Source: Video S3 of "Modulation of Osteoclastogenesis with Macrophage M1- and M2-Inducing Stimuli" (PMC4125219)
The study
The authors grow RAW 264.7 mouse macrophages with RANKL, which drives fusion into multinucleated giant cells, and add either LPS/IFNγ or IL-4 from day 1 to test how these stimuli affect the giant cells. They also use cytoskeletal drugs to test what sets the shape of the RANKL+LPS/IFNγ giant cells.

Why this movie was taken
It is the no-drug control for companion movies of the same type of cell given cytochalasin D or blebbistatin. It shows day 4 RANKL+LPS/IFNγ cells, live, at 37°C and 5% CO2. It is a single grey panel with no colour marker; the caption says epifluorescence imaging, but the frames look like relief-contrast transmitted light. Scale bar 50 µm. The caption gives one image every 4 min for 21 h, played at 30 fps; the file has 211 frames, which at 4 min would cover about 14 h, so the exact timing is unsure. No clock is printed.

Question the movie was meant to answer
Without any cytoskeletal drug, what do the overall shape, the surface and the nuclei of these giant cells do over many hours?

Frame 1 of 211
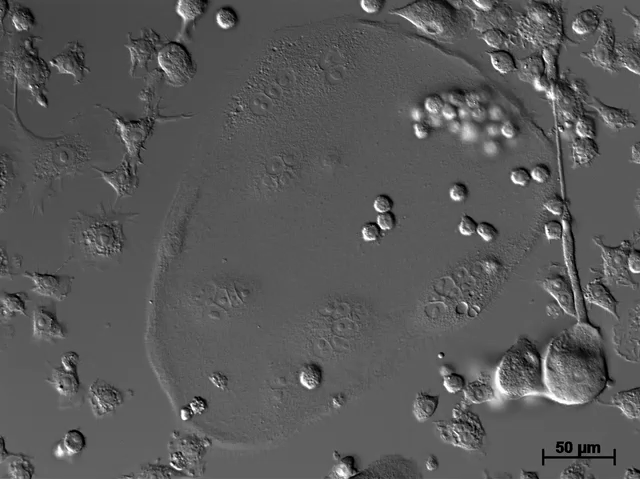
Macrophage fusion has built one enormous multinucleated cell here, roughly 300 µm across, surrounded by unfused macrophages about 10-30 µm wide. RANKL makes RAW 264.7 precursors competent to fuse, pooling their cytoplasm, membrane and nuclei; LPS/IFNγ adds an inflammatory, M1-type stimulus. In such a syncytium, actin and myosin II generally set how far the edge spreads and how strongly the body contracts, while microtubules and motors help position the nuclei. This untreated control shows what that machinery does before cytochalasin D (actin) or blebbistatin (myosin II) disturbs it.

At the start, the giant cell is spread and very thin, with a smooth, rounded outline and a slightly thickened rim along part of its edge, suggesting strong adhesion and a fairly even balance of tension. Its nuclei, many with visible nucleoli, sit in several separate groups within granular cytoplasm, leaving a broad, nearly organelle-free region between them. Small round cells lie over it, including a heap rising out of focus; they may be loosely attached, dying or future fusion partners, which one frame cannot settle. Nearby, two thick, compact bodies, one drawn into a long cable, are probably giant cells in a more contracted state. Many small neighbours carry spiky protrusions, consistent with activated macrophages.

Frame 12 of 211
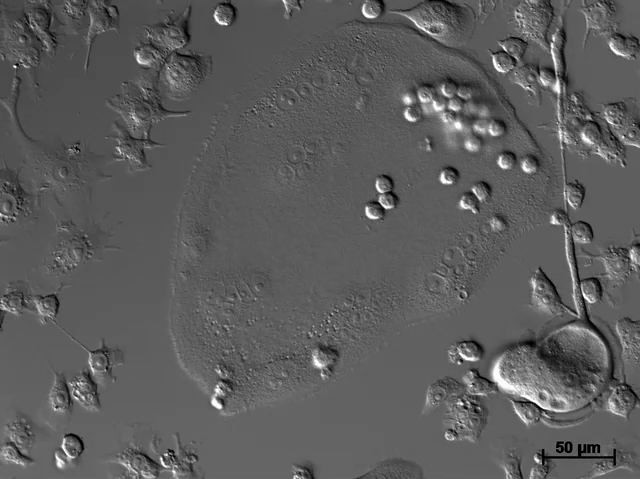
The giant cell is pulling in one side while holding the other. Its lower margin withdraws by roughly 20-25 µm, the adjacent side edge by somewhat less, and the lower outline flattens and turns inward between a few corners, while the opposite rim barely moves. Local loss of adhesion under actomyosin tension would probably do this, so the even tension I inferred at the start does not hold. The nuclei stay in separate groups; those nearest the retracting side shift inward, and granular cytoplasm becomes more conspicuous there. The central trio of round cells and the round cell near the lower margin are carried about 14-15 µm in the direction of the retraction, without visibly merging, so the pull reaches well beyond the retreating edge.

The two compact bodies beside it become one. They remain divided by a deep cleft until about frame 5, then share a smooth, continuous surface by frame 7, only a couple of imaging intervals later. This suggests fusion, although they already touched at their base and could have been lobes of one cell. The joined body then spreads a thin lamella around its far side, so even a contracted cell can still extend its edge.

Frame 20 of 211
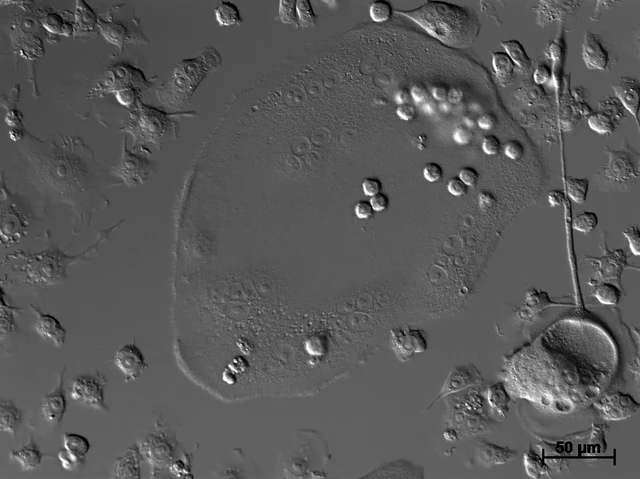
The giant cell is now remodelling its edge rather than simply withdrawing. The sharp lower corner persists to about frame 17, then rounds off by frames 19-20. The formerly flat margin beside it bulges out slightly, and the rim thickens along that flank, probably as actin and membrane pile up where an adhesion has let go. The side facing the cable keeps drawing in by about 10 µm.

The round cells on top travel inward together: those near the cable side and those at the old corner both move roughly 10-15 µm toward the middle, while most nuclei shift less. This suggests they are attached to a surface flowing inward, perhaps by cortical actin flow, rather than floating. None visibly merges.

In the joined body, granular cytoplasm now runs unbroken across the former cleft and nuclei come into view on the side of the old larger body. This makes fusion the better reading, though separate lobes of one cell are not excluded. Its far part stays a smooth, organelle-poor dome. A small macrophage crawls up to the giant's margin without merging.

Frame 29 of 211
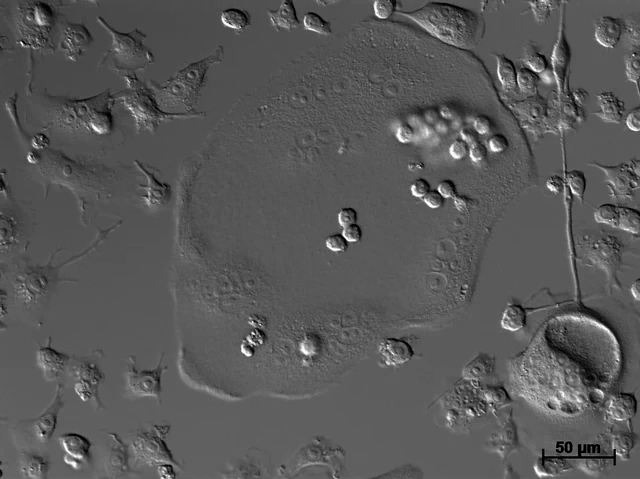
The giant cell's upper surface is probably flowing inward faster than its interior, which strengthens the cortical-flow idea. The central trio of round cells travels steadily for almost 30 µm, while a cluster near the opposite lower edge moves about 20 µm the other way, also inward. Nearby nuclei mostly shift only a few micrometres, so the surface and nuclei are largely uncoupled. Independent crawling remains possible, but these cells are rounded and show little sign of it. The round cells near the cable side also pack closer together, still without visible merging.

The margin becomes more angular. It bows inward between fixed points on the cable side, drawing in by roughly 5-10 µm; the far side gains a corner and a straighter edge, and the lower rim becomes shallowly scalloped. This is what actomyosin tension between uneven adhesions would produce. The small macrophage at the lower margin still has not fused, and the joined body keeps its smooth dome and granular lobe distinct.

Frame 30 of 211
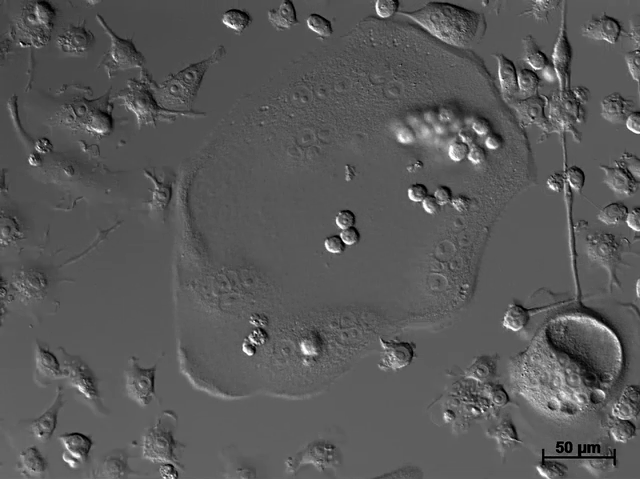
Over this single interval the giant cell's surface probably keeps flowing inward while its interior stays put. The central trio of round cells and those near the cable side each advance only about 2-3 µm, and the nearby nuclei hold position. The margin also keeps its corners and inward-bowed edge, so its tension and adhesions change little on this timescale.

The unfused macrophages remodel much faster. Beside the giant's cable-side rim, a broad, flat sheet draws back into two distinct cells with a curved ruffle between them and short processes beneath, as expected from rapid actin-driven protrusion and withdrawal. The small macrophage below the giant now extends a narrow process to its margin. Both outlines remain visible, so this is apparent contact, not demonstrated fusion. The joined body's dome and granular lobe are essentially unchanged.

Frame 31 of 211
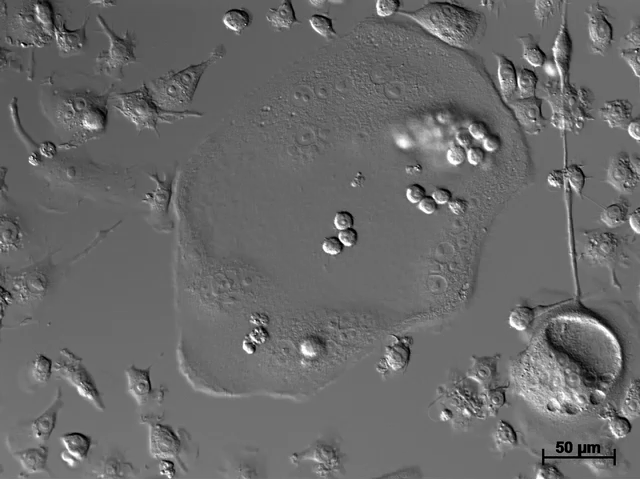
The giant cell is trimming its thin margin while its body stays spread. Along the lower flank, a narrow lamella outside the granular cytoplasm draws in by a few micrometres, and the shallow scallops straighten into a taut edge ending in a sharper corner. Local adhesion release under actomyosin tension would probably do this. The nuclei barely move, so the pull is not reorganising the interior.

The central trio and the round cells near the cable side drift only another 1-2 µm. A small granular body nearby moves about 7-8 µm in a different direction, so one uniform surface flow cannot explain everything on top. It may be loosely attached or moving by itself.

The small macrophage at the lower margin rounds up and withdraws its spread processes, weakening the idea that its contact was leading to fusion. On the opposite flank another macrophage flattens a sheet against the giant's edge, but their boundary persists.

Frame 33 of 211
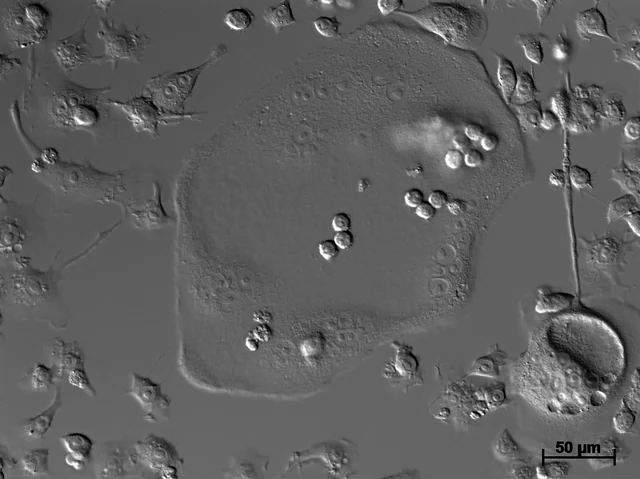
The cable attached to the joined body has probably lost its far support. The spindle-shaped swelling far along it stays put for one interval. By the next, the swelling sits about 40 µm nearer the joined body, small knots dot the cable below it, and the long stretch beyond has gone apart from a short stub. Recoil after release fits this better than a macrophage sliding along an intact cable. At the cable's base, a macrophage hauls itself about 25 µm along its own process and compacts there, as contraction toward an anchored tip would do.

The giant cell changes more slowly. The sharp lower corner noted last time softens into a curve, so that adhesion has probably let go. The central trio and other round cells creep a further 2-4 µm, while the nuclei hold position.

The small macrophage at the lower margin spreads and extends spikes again, so its rounding was temporary; its counterpart on the opposite flank gathers in its sheet. Neither fuses.

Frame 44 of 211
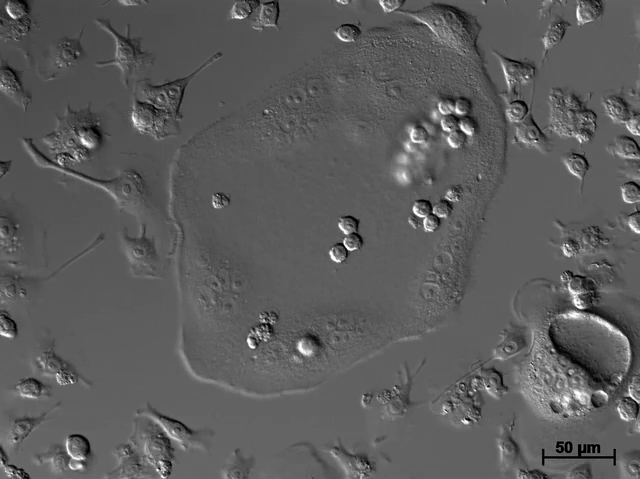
The giant cell is probably taking in a neighbour. At its upper cable-side corner, beyond the heap, a spindle-shaped cell with two or more nuclei lies against the rim. The sharp border between them holds to about frame 40, fades by frame 42 and is gone by now, where granular cytoplasm fans from the neighbour into the giant. RANKL-driven fusion fits best, though no membrane marker confirms it.

The joined body's cable collapses back to its base: the shaft shortens and bunches into a knobbly mass that reaches the body by about frame 39, leaving only a small clump by now. Taking minutes rather than seconds, this suggests active contraction and membrane bunching, not just elastic recoil.

The giant loses its cable-side corner between about frames 37 and 44; the tip draws in roughly 15 µm while the bowed edge below fills out, consistent with an adhesion releasing. Its round cells no longer fit uniform inward flow: the trio and nearby quartet drift about 7 µm toward the cable side, and a small granular body travels about 45 µm to join the quartet.

The joined body's "dome", sharply bounded and organelle-free, may be a large vacuole rather than a lobe.

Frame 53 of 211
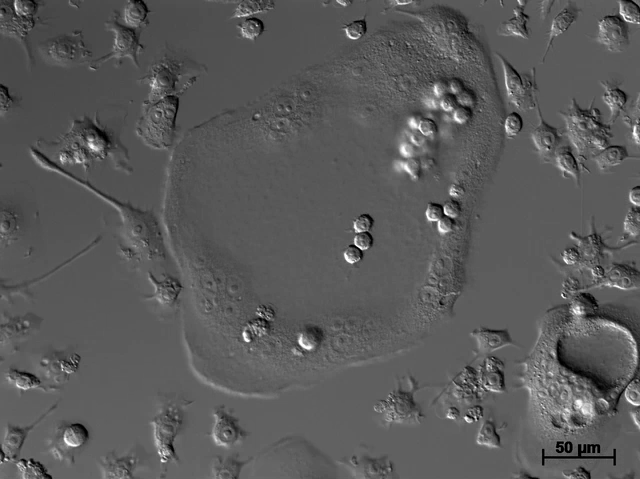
A granular body crosses nearly the whole giant cell and leaves it, showing that objects on top can move independently of its surface. From frame 44 it covers roughly 135 µm by frame 50, about 15-25 µm per interval, and blurs out of focus as it passes the central trio, which shifts only about 8 µm. It reaches the nucleus-rich cable-side flank, and by frame 52 what is probably the same body sits on the dish about 35 µm farther on, beside a spread macrophage. It therefore most likely travelled over the syncytium rather than inside it as engulfed cargo. A similar granular body leaves the quartet's edge by frame 47.

The cable-side margin bows inward by another 5-8 µm above a sharper lower corner, while the opposite edge advances a few micrometres and loses its notch. Tension and protrusion thus act in different places, with nuclei still grouped.

At the upper corner, the fusing neighbour's granular cytoplasm spreads farther into the giant and its outer edge flattens into a common outline, while its nuclei remain close together. The joined body withdraws its thin arched lamella by about frame 49 and re-extends an edge there; its presumed vacuole persists.

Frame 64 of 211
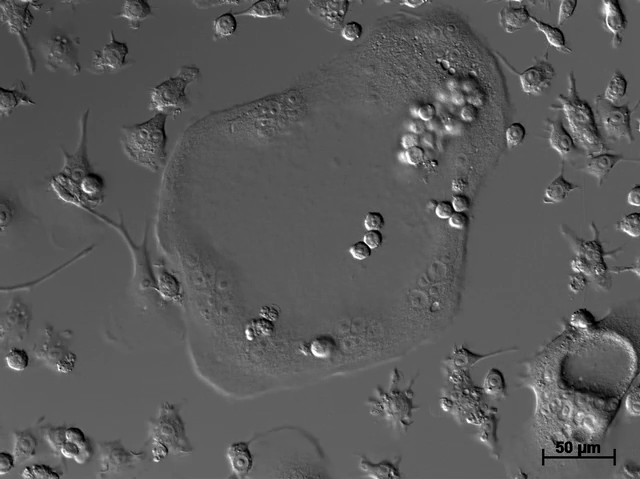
The giant cell has probably completed its fusion with the neighbour at the upper corner. That cell's nuclei now lie flat in cytoplasm shared with the giant, inside one smooth outline, although no membrane marker proves it. From about frame 56, small clear spheres appear where its granular cytoplasm entered and grow to roughly 3-6 µm; they may be new vacuoles, and their position could mean that fusion supplied membrane or fluid for them.

Elsewhere the giant shifts tension around its rim: one adhesion lets go while another sharpens. The cable-side lower corner softens by about frame 57, and the edge above it draws in roughly 10 µm. The opposite lower rim changes from a curve into a straighter edge ending in a new corner, and the upper margin bows inward. Local adhesion turnover under actomyosin tension probably does this. The older nuclear groups shift only a few micrometres.

The central trio, the quartet and a round cell near the lower margin all move about 6-8 µm toward the cable side, so the surface probably carries them together, but no longer inward. The quartet now sits against the retracting margin, still unmerged.

The joined body pulls in its vacuole-side lamella to a taut edge, exposing more nuclei; the presumed vacuole persists.

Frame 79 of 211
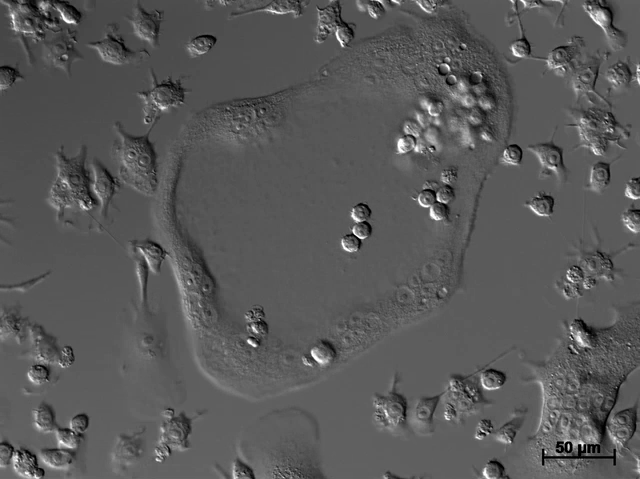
The giant cell is concentrating cytoplasm and nuclei into a thicker peripheral band around a flat, nearly organelle-free centre. Along the flank opposite the old cable side, the nuclei compact into a raised ridge with a sharp inner border, while the outer edge hardly moves; cortical contraction or changing microtubule-based positioning could do this. The lower cable-side edge meanwhile retracts roughly 15 µm to a sharper corner, the upper rim bows farther inward, and the bottom corner rounds.

The trio and quartet reverse course, moving about 8-13 µm away from the cable side, while the round cell near the lower margin barely shifts. Their transport is therefore local and changeable. The clear spheres beside the heap keep swelling, the largest to about 8 µm, as vacuoles gaining fluid would.

In the joined body, the presumed vacuole persists to about frame 73, turns shallower by frame 75, and is gone by now, as granular cytoplasm fills its place and many nuclei lie exposed. Emptying of a vacuole fits, though closure of a hole through the cell is possible. A neighbouring spread cell pushes out a broad lamella below the giant.

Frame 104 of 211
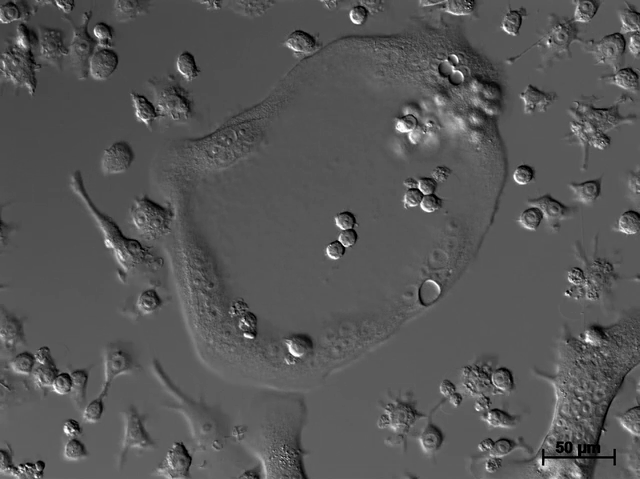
The giant cell is redistributing its spread rather than shrinking. Its inward-bowed cable-side rim swells outward by about 15 µm while the sharp corner below is lost and the heap-side rim above draws in slightly, so released tension and renewed protrusion probably go together. The opposite upper corner pulls back about 20 µm and its nuclei travel with it, a closer coupling to the margin than earlier. The raised nuclear ridge flattens, so that compaction was reversible.

Clear spheres behave like large fluid-filled vacuoles. Near the lost corner, one grows from a few micrometres to nearly 20 µm long; a smaller companion crumples into an angular shape by frame 95 and is gone by frame 97. The larger one does not grow as this happens, so the companion more likely emptied than merged. Beside the heap, the largest sphere enlarges to about frame 98, shrinks by frame 102 and is gone by now, through discharge, collapse or focus change.

The trio, quartet and lower round cell all move about 8-17 µm away from the cable side, suggesting broader surface transport. The neighbour's lamella now reaches the giant's lower margin; fusion is not shown.

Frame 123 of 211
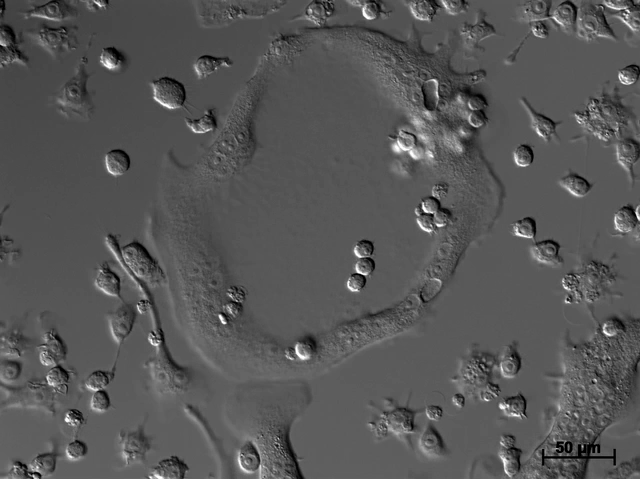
The giant cell is gathering cytoplasm and nuclei back into a raised peripheral band, so this compaction recurs. Along the lower cable-side flank, the band narrows by about frame 113, with nuclei lined up beside a sharp inner border. Tension stays local: the heap-side rim draws in about 20 µm, while a corner below it sharpens by frame 113 and then rounds into a lamella. A deep notch opens on the opposite upper flank, yet the margin above it bulges outward.

A macrophage touching that bulge flattens by about frame 117 and is now a granular patch with no clear boundary, suggesting fusion. Another touches the notch, then leaves, so contact alone is not enough.

The spheres above the heap pass through a peanut shape near frame 120 to form one elongated body, strengthening the vacuole-merging idea. The lower vacuole elongates within the narrow band, then abruptly becomes smaller and shallower, consistent with partial emptying.

The trio moves about 25 µm toward the lower cable side and the quartet about 15 µm, another reversal of surface transport.

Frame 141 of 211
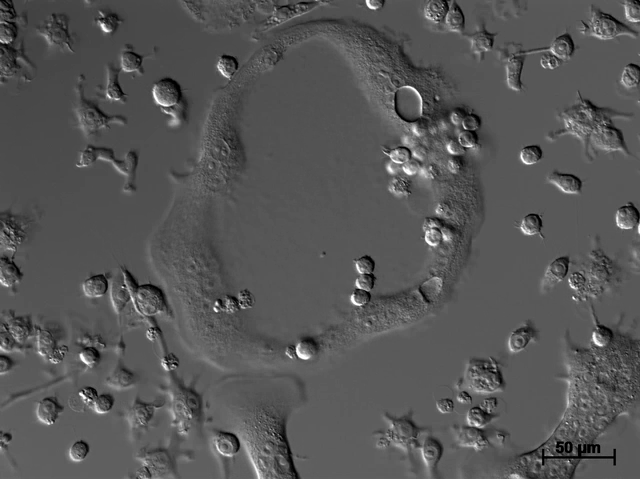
The giant cell is redistributing its edge again: one lamella retreats as neighbouring stretches advance. The heap-side lamella on the cable side holds to about frame 132, then draws in roughly 15 µm and loses its corner, while the flank below pushes out into a blunt corner around the lower vacuole. The spiky margin by the heap also retracts and smooths. On the opposite flank the edge advances about 10 µm and the deep notch becomes shallow, so that indentation was temporary. Adhesion release with local actin-driven protrusion probably explains this better than whole-cell contraction.

The merged sphere above the heap widens steadily from about 11 to 20 µm and rounds up, as expected of a vacuole gaining fluid or more membrane. The lower one turns angular, perhaps squeezed by surrounding cytoplasm.

The trio travels about 10 µm to the band's inner border and the quartet packs differently, without proven uptake. The neighbour's lamella below keeps a distinct boundary, so prolonged close apposition has not produced visible fusion.

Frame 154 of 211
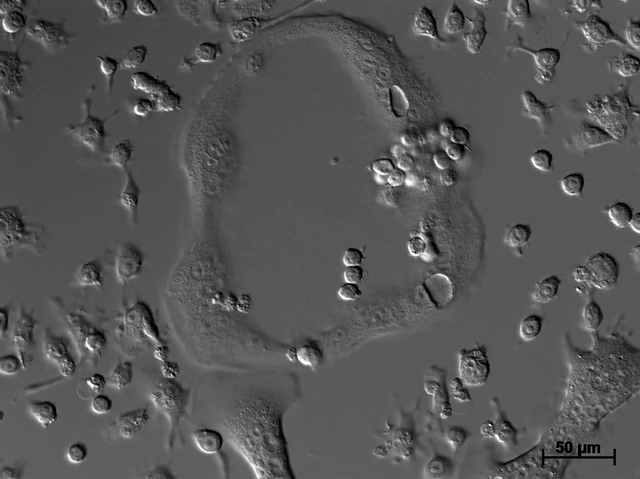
The giant cell's vacuoles fill and empty independently. The merged one above the heap stays roughly 20-25 µm across until frame 145, collapses within one interval to a crumpled outline about 10-15 µm long at frame 146, then smooths and gradually lengthens to about 22 µm. That fast loss and slow recovery fit fluid discharge and refilling, with the crumpled outline suggesting membrane left slack, though a closing and reopening hole cannot be excluded. The lower vacuole meanwhile widens from about 16 to 20 µm and loses its angular outline.

On the flank opposite the cable side, the rim pinches into a waist between two nuclear groups. The lower part draws in about 12-20 µm, while the upper bulges out by roughly 13 µm and its nuclei shift with it, so margin and nuclei are coupled there. The cable-side rim indents below the heap beside a rounded lamella; heap, trio and quartet move about 7-12 µm away from that side.

Outside, a large rounded neighbour is probably dividing: it elongates from frame 142, pinches at its middle by about frame 147, and forms two lobes with blebs and spikes. Such blebbing is usual at cytokinesis, but no chromosomes are visible here to confirm mitosis.

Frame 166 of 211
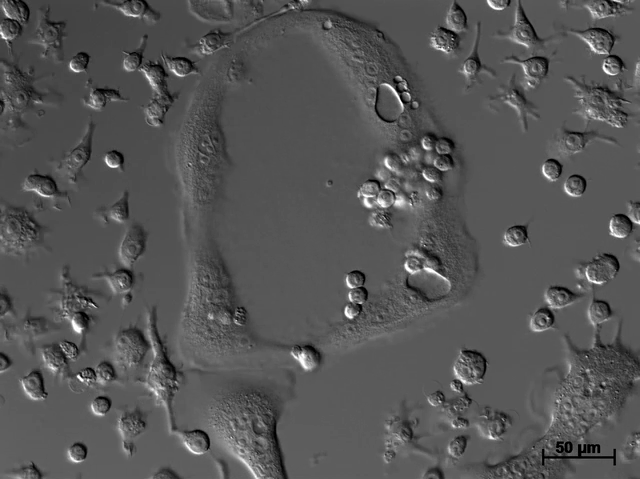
The giant cell is filling its vacuoles as its surface carries passengers toward the lower rim. The upper vacuole swells steadily from about 12 × 23 to 20 × 27 µm, and by frame 160 a row of small clear spheres appears beside it and slowly enlarges. New vacuoles fed by macropinocytosis would fit, but no tracer shows fluid uptake. The lower vacuole widens to about 30 µm and flattens as the quartet comes up against it, suggesting its shape depends on its surroundings as well as its contents.

The trio, quartet, heap and a speck over the empty centre all shift about 12-17 µm with a shared component toward the lower rim, supporting broad surface transport. The bright body on that rim barely moves, so it may be anchored.

On the flank opposite the cable side, the waist refills by about 7 µm while the bulge below draws in by 10-12 µm, leaving a straighter edge. The cable-side lamella retracts above a sharpening lower corner, so tension is redistributed again without collapse.

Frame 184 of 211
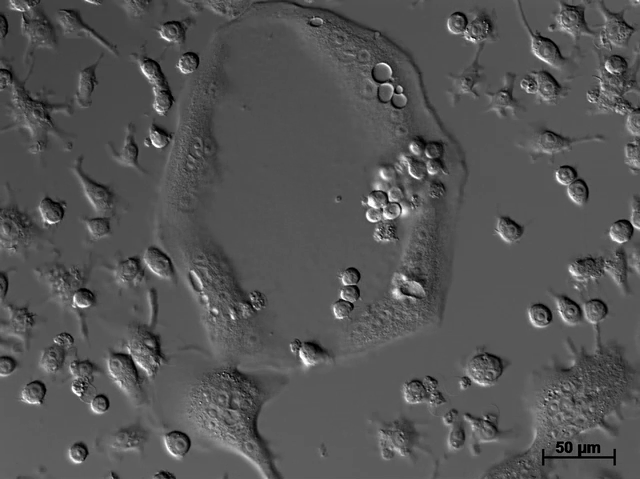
The giant cell is pulling in both lower flanks while pushing out elsewhere, so its tension is again being redistributed. Opposite the cable side, the lower corner sweeps in by about 25 µm, mostly after frame 172, leaving fine strands that are probably retraction fibres. Nuclei there move inward too, while the flank above bulges out by about 15 µm. The lower cable-side lamella draws in by 20-25 µm.

The two large vacuoles first empty almost together, then go separate ways. The upper one crumples at frame 167 and the lower one shrinks at frame 168, perhaps by chance or through a shared rise in tension. The upper one's small companions then enlarge to roughly 6-14 µm without a break, whereas the lower one refills until frame 181 and collapses again within one interval, favouring rapid discharge and slow refilling. A new clear body lengthens to about 15 µm parallel to the retracting edge, probably squeezed by local tension.

The round cells against the lower vacuole lose separate outlines by about frame 181; fusion, engulfment or overlap could explain this. A macrophage reaches the new bulge by about frame 175 but keeps its boundary, so contact still does not ensure fusion.

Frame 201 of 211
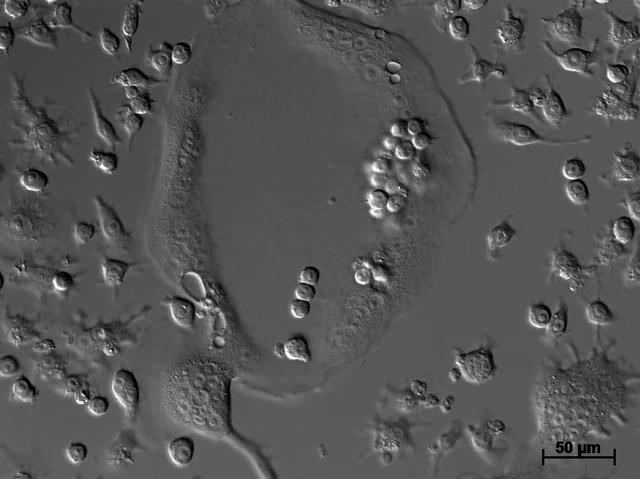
The giant cell is trading spread area between flanks: its lower cable-side corner draws in about 25-30 µm and rounds off, while the rim beside the heap advances roughly 8 µm and the bottom margin pushes out a ruffled lamella. The bright body I thought was anchored to that lower rim now lies well inside it, so it was not fixed to the edge. The adjacent neighbour meanwhile gathers its own lamella into a sharp border.

The vacuoles now empty at different times. The upper cluster collapses between frames 188 and 191, leaving one small sphere, then two regrow to about 8-10 µm; the lower one keeps refilling to frame 193 and is gone by frame 197. Round cells appear in its place, weakening the case that those lost earlier had fused or been engulfed. On the opposite flank, the elongated vacuole disappears by frame 198 as its neighbour swells to about 20 µm, by merging or independently.

The trio moves about 30 µm away from the cable side but the central speck only 5 µm, so transport is uneven. A macrophage reaches the vacuolated flank without visibly fusing.

